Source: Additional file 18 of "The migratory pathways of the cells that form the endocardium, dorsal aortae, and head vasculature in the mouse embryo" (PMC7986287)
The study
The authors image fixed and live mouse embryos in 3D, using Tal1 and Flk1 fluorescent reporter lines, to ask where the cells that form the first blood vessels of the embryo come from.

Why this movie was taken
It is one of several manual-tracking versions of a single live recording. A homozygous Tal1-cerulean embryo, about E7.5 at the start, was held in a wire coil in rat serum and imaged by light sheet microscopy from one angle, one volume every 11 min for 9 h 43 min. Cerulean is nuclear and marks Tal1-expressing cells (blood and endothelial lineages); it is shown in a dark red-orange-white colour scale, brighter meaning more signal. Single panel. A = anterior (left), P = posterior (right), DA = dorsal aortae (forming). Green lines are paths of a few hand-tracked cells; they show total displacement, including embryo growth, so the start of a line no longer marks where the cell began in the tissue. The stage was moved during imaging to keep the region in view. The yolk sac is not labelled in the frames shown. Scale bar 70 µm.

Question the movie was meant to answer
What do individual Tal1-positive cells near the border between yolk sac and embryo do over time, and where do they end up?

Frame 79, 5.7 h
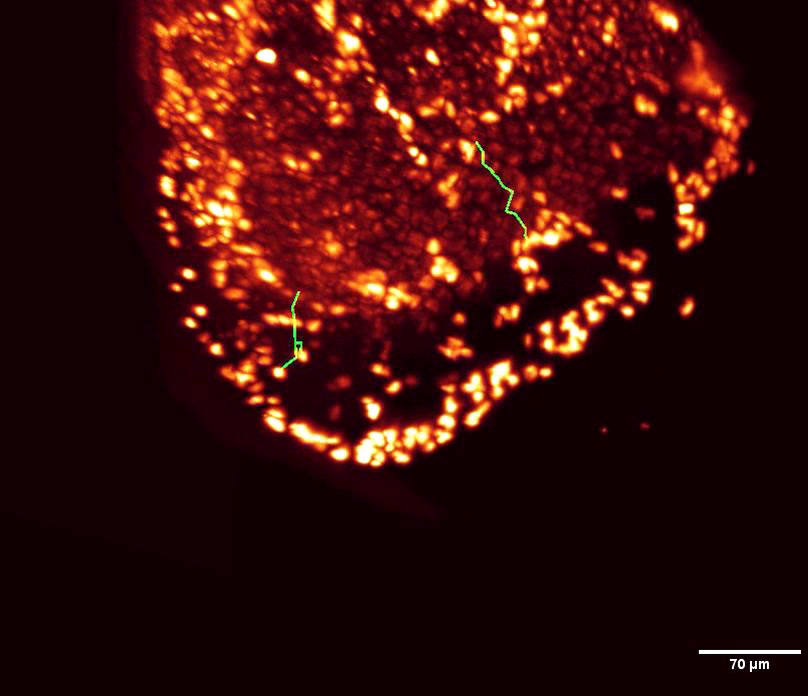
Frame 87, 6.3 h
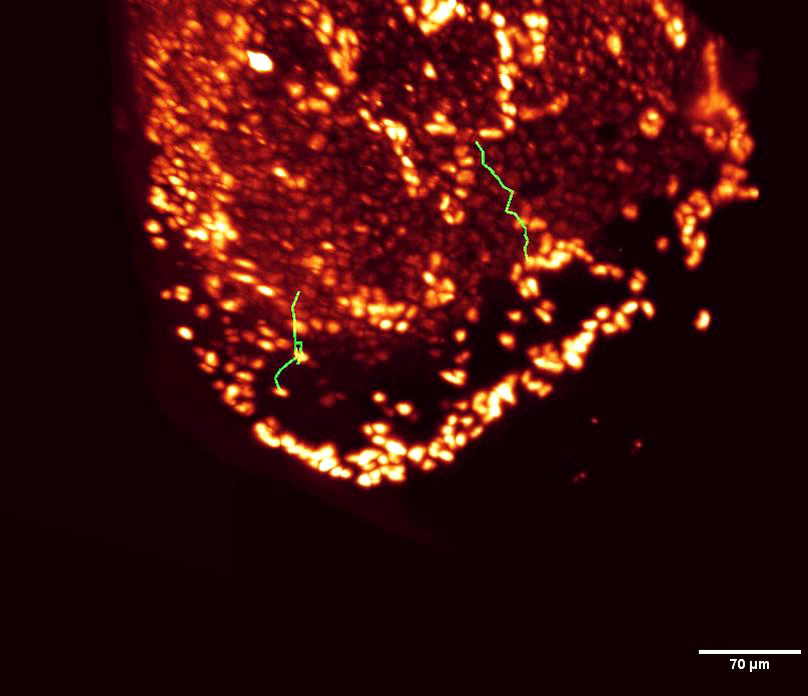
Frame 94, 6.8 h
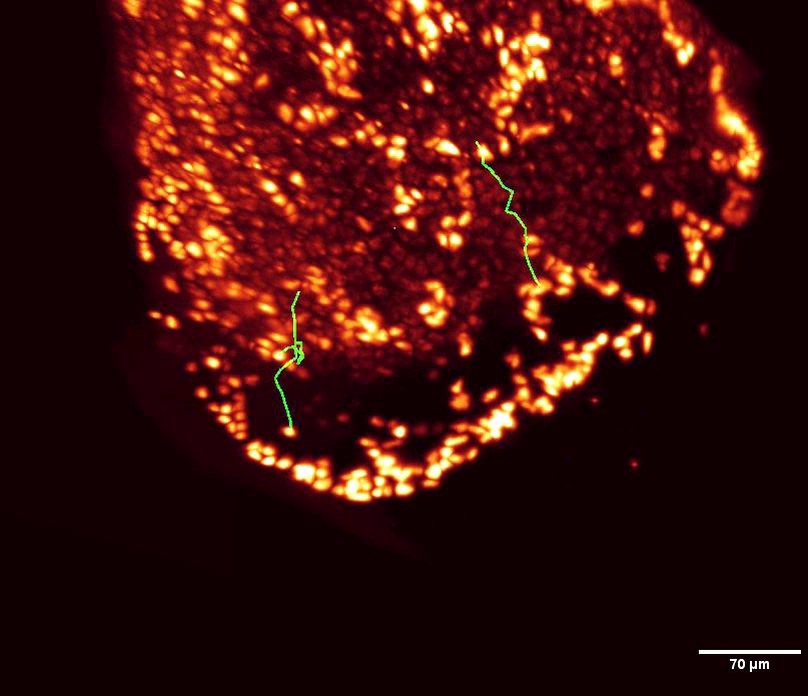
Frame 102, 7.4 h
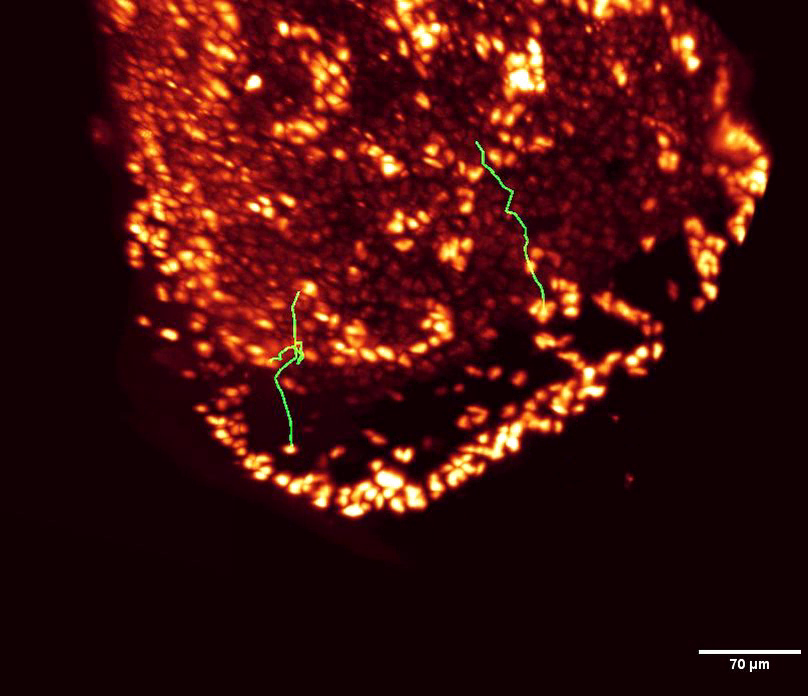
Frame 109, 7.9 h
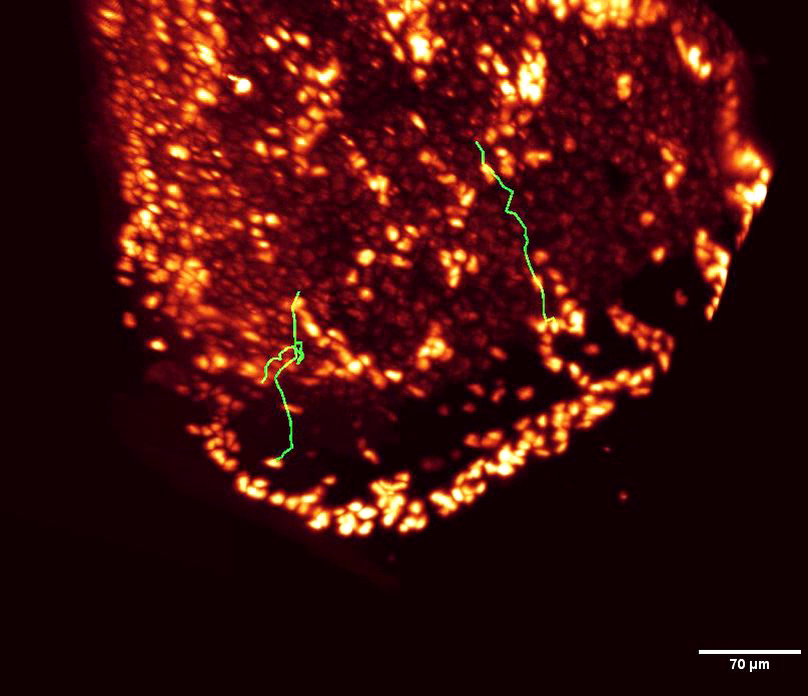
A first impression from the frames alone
Sister Tal1-positive cells separate to opposite sides of the gap, then meet again at an anterior site. Seen: the founder divides at about 5.3 h. One daughter runs distally toward the cord while the other falls back to the yolk sac border, and they are about 54 µm apart at 6.8 h. The leader then hooks anteriorly from about 7.7 h, stalls near 9.2 h, and the sister catches up to about 10 µm by 9.7 h. Shared growth alone would not be expected to carry two cells apart and then together again. Inference: the cells may explore and then be recaptured by adhesion or a guidance cue, they may wander randomly, or different tissue layers may shear past each other with the sister carried by the advancing border. The background does not explain a reunion.

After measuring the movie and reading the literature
Sister vessel cells part, both rejoin yolk sac
In one embryo, two daughters of a single blood-vessel precursor moved about 62 µm apart and came back to about 14 µm, mainly because one stopped moving towards the embryo's tip and the advancing yolk sac edge carried the other onto it, a return that the authors had already reported.

What could not be tested comes first. The claim needs 3D subtraction of local tissue motion, proof that the sisters end at the same depth, and a fair comparison with unrelated pairs. Raw volumes were not available. The depth match in the oblique movie failed. The automatic pair control lost the leader itself, so it cannot say how rare a reunion is.

What is seen, in 1 of 1 tracked pair in one embryo: a Tal1-positive cell just inside the embryo, near the anterior yolk sac border, divides at about 5.3 h. One daughter hardly advances, slipping about 7 µm back, and the border absorbs it. The other crosses most of the Tal1-poor gap. They are 62 µm apart at 7.5 h. The leader then turns anteriorly, makes almost no further distal progress, and by 9.5 h the two are about 14 µm apart in projection. The observation holds.

Is it more than tissue movement? Between 7.7 and 8.6 h the leader moved 30 µm anteriorly and 3 µm distally; its 12 nearest tracked nuclei moved 6 and 25 µm. The residual, about 33 µm, is above the field's 99th percentile (23 µm, n = 379). In the last hour the residual is about 23 µm, only level with that percentile (n = 326). The sister matched its neighbours at first but lagged them by 12 µm anteriorly later. Uniform growth or stage motion alone does not fit. The simplest account is that the leader stopped or reversed relative to the vascular tissue, and the border brought the sister to it. Whether this is active, or the leader rests on a slower unlabelled layer, is untested. Nothing indicates attraction between sisters.

Against a general rule: an unrelated gap cell (1 of 1 followed) did not arrest like the leader, and this pair was chosen because it looked unusual. The leader is visible without its line in another version of the recording, but the sister's identity inside the border rests on the authors' manual 3D track.

The source paper already reports the event: the cell divides and both daughters move back to join the yolk sac at different times, drawn in Fig. 3b. I found no sister-distance measurement there in the passages read. Earlier work describes stopping and meandering mesoderm cells with linked daughters and wide sister dispersal. What remains as new is a measured separation and a 2D neighbour comparison for one pair, so interest is low.

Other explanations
1. The leader sits on a differently moving layer (endoderm, matrix, cardiac mesoderm) and the border slides past. For: its distal motion almost stops while labelled tissue moves. Against: before the turn it moved distally 26 µm in 6.6-7.7 h. Unlabelled layers are not shown; not separable from arrest. About 20%.
2. The sisters lie at different depths at the end. For: only one view of the pair is drawn and my oblique match failed. Against: authors used 3D data and place both at the yolk sac. About 20% that the true final gap is clearly above 20 µm.
3. Sister identity swapped in the crowded border. For: not separable by eye in 2D from 6.4 to 8.5 h. Against: authors' 3D tracking. About 15%; the leader's path would stand.
4. Sister-specific adhesion or a thin bridge. For: mouse mesoderm daughters can stay linked by thin projections for hours (PMC6450669). Against: those travel in parallel about 15 µm apart; no membrane label here. About 5%, untested.
5. Uniform growth, stage motion or display artefact alone: does not fit the leader's motion relative to neighbours.
These overlap and need not sum to 100%.

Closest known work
Nearest is the source, PMC7986287 (passages and Fig. 3 opened): same cells, same division, same return to the yolk sac. Left as new: only the separation curve and a 2D neighbour comparison for one pair.
PMC6450669 (passages opened): earlier mouse mesoderm; daughters run parallel, mean 15.6 µm apart, linked by thin projections; cells stop, tumble and meander. Differs: no 60 µm separation and return.
PMC12170898 (passages opened): sister distances in mouse mesoderm, wide dispersal, endothelial-like progeny in embryonic and extraembryonic mesoderm. Differs: no reunion in the passages read.
PMC2939056 (passages opened): quail endothelial nuclei with tissue motion subtracted; residual motion looks random. Different species and site.
PMC5400512 (passages opened): chick angioblasts; some daughters enter the heart, others stay in vitelline vessels. No return in the passages read.
PMC3704669 (opened): no match for daughter or sister.

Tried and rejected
Cross-correlation to align files 17 and 18 gave inconsistent offsets; I used a leader-nucleus offset of (39, 56) px, which drifts, so separations come from the green tips of the main movie. Depth test by matching the pair in file 19 failed: two isolated gap nuclei fit the leader. Box medians of flow had few cord nuclei early and were replaced by 12 nearest neighbours. Automatic pair control: fails to recover the known pair, so not used as evidence. Shared anterior hook: the unrelated gap cell moved 7 µm anterior against the leader's 30, so the hook is not shared by that cell. File 20 shows short track tails in a different view and was not used. My earlier wording that one sister goes straight back is withdrawn: it moved only about 7 µm proximally.

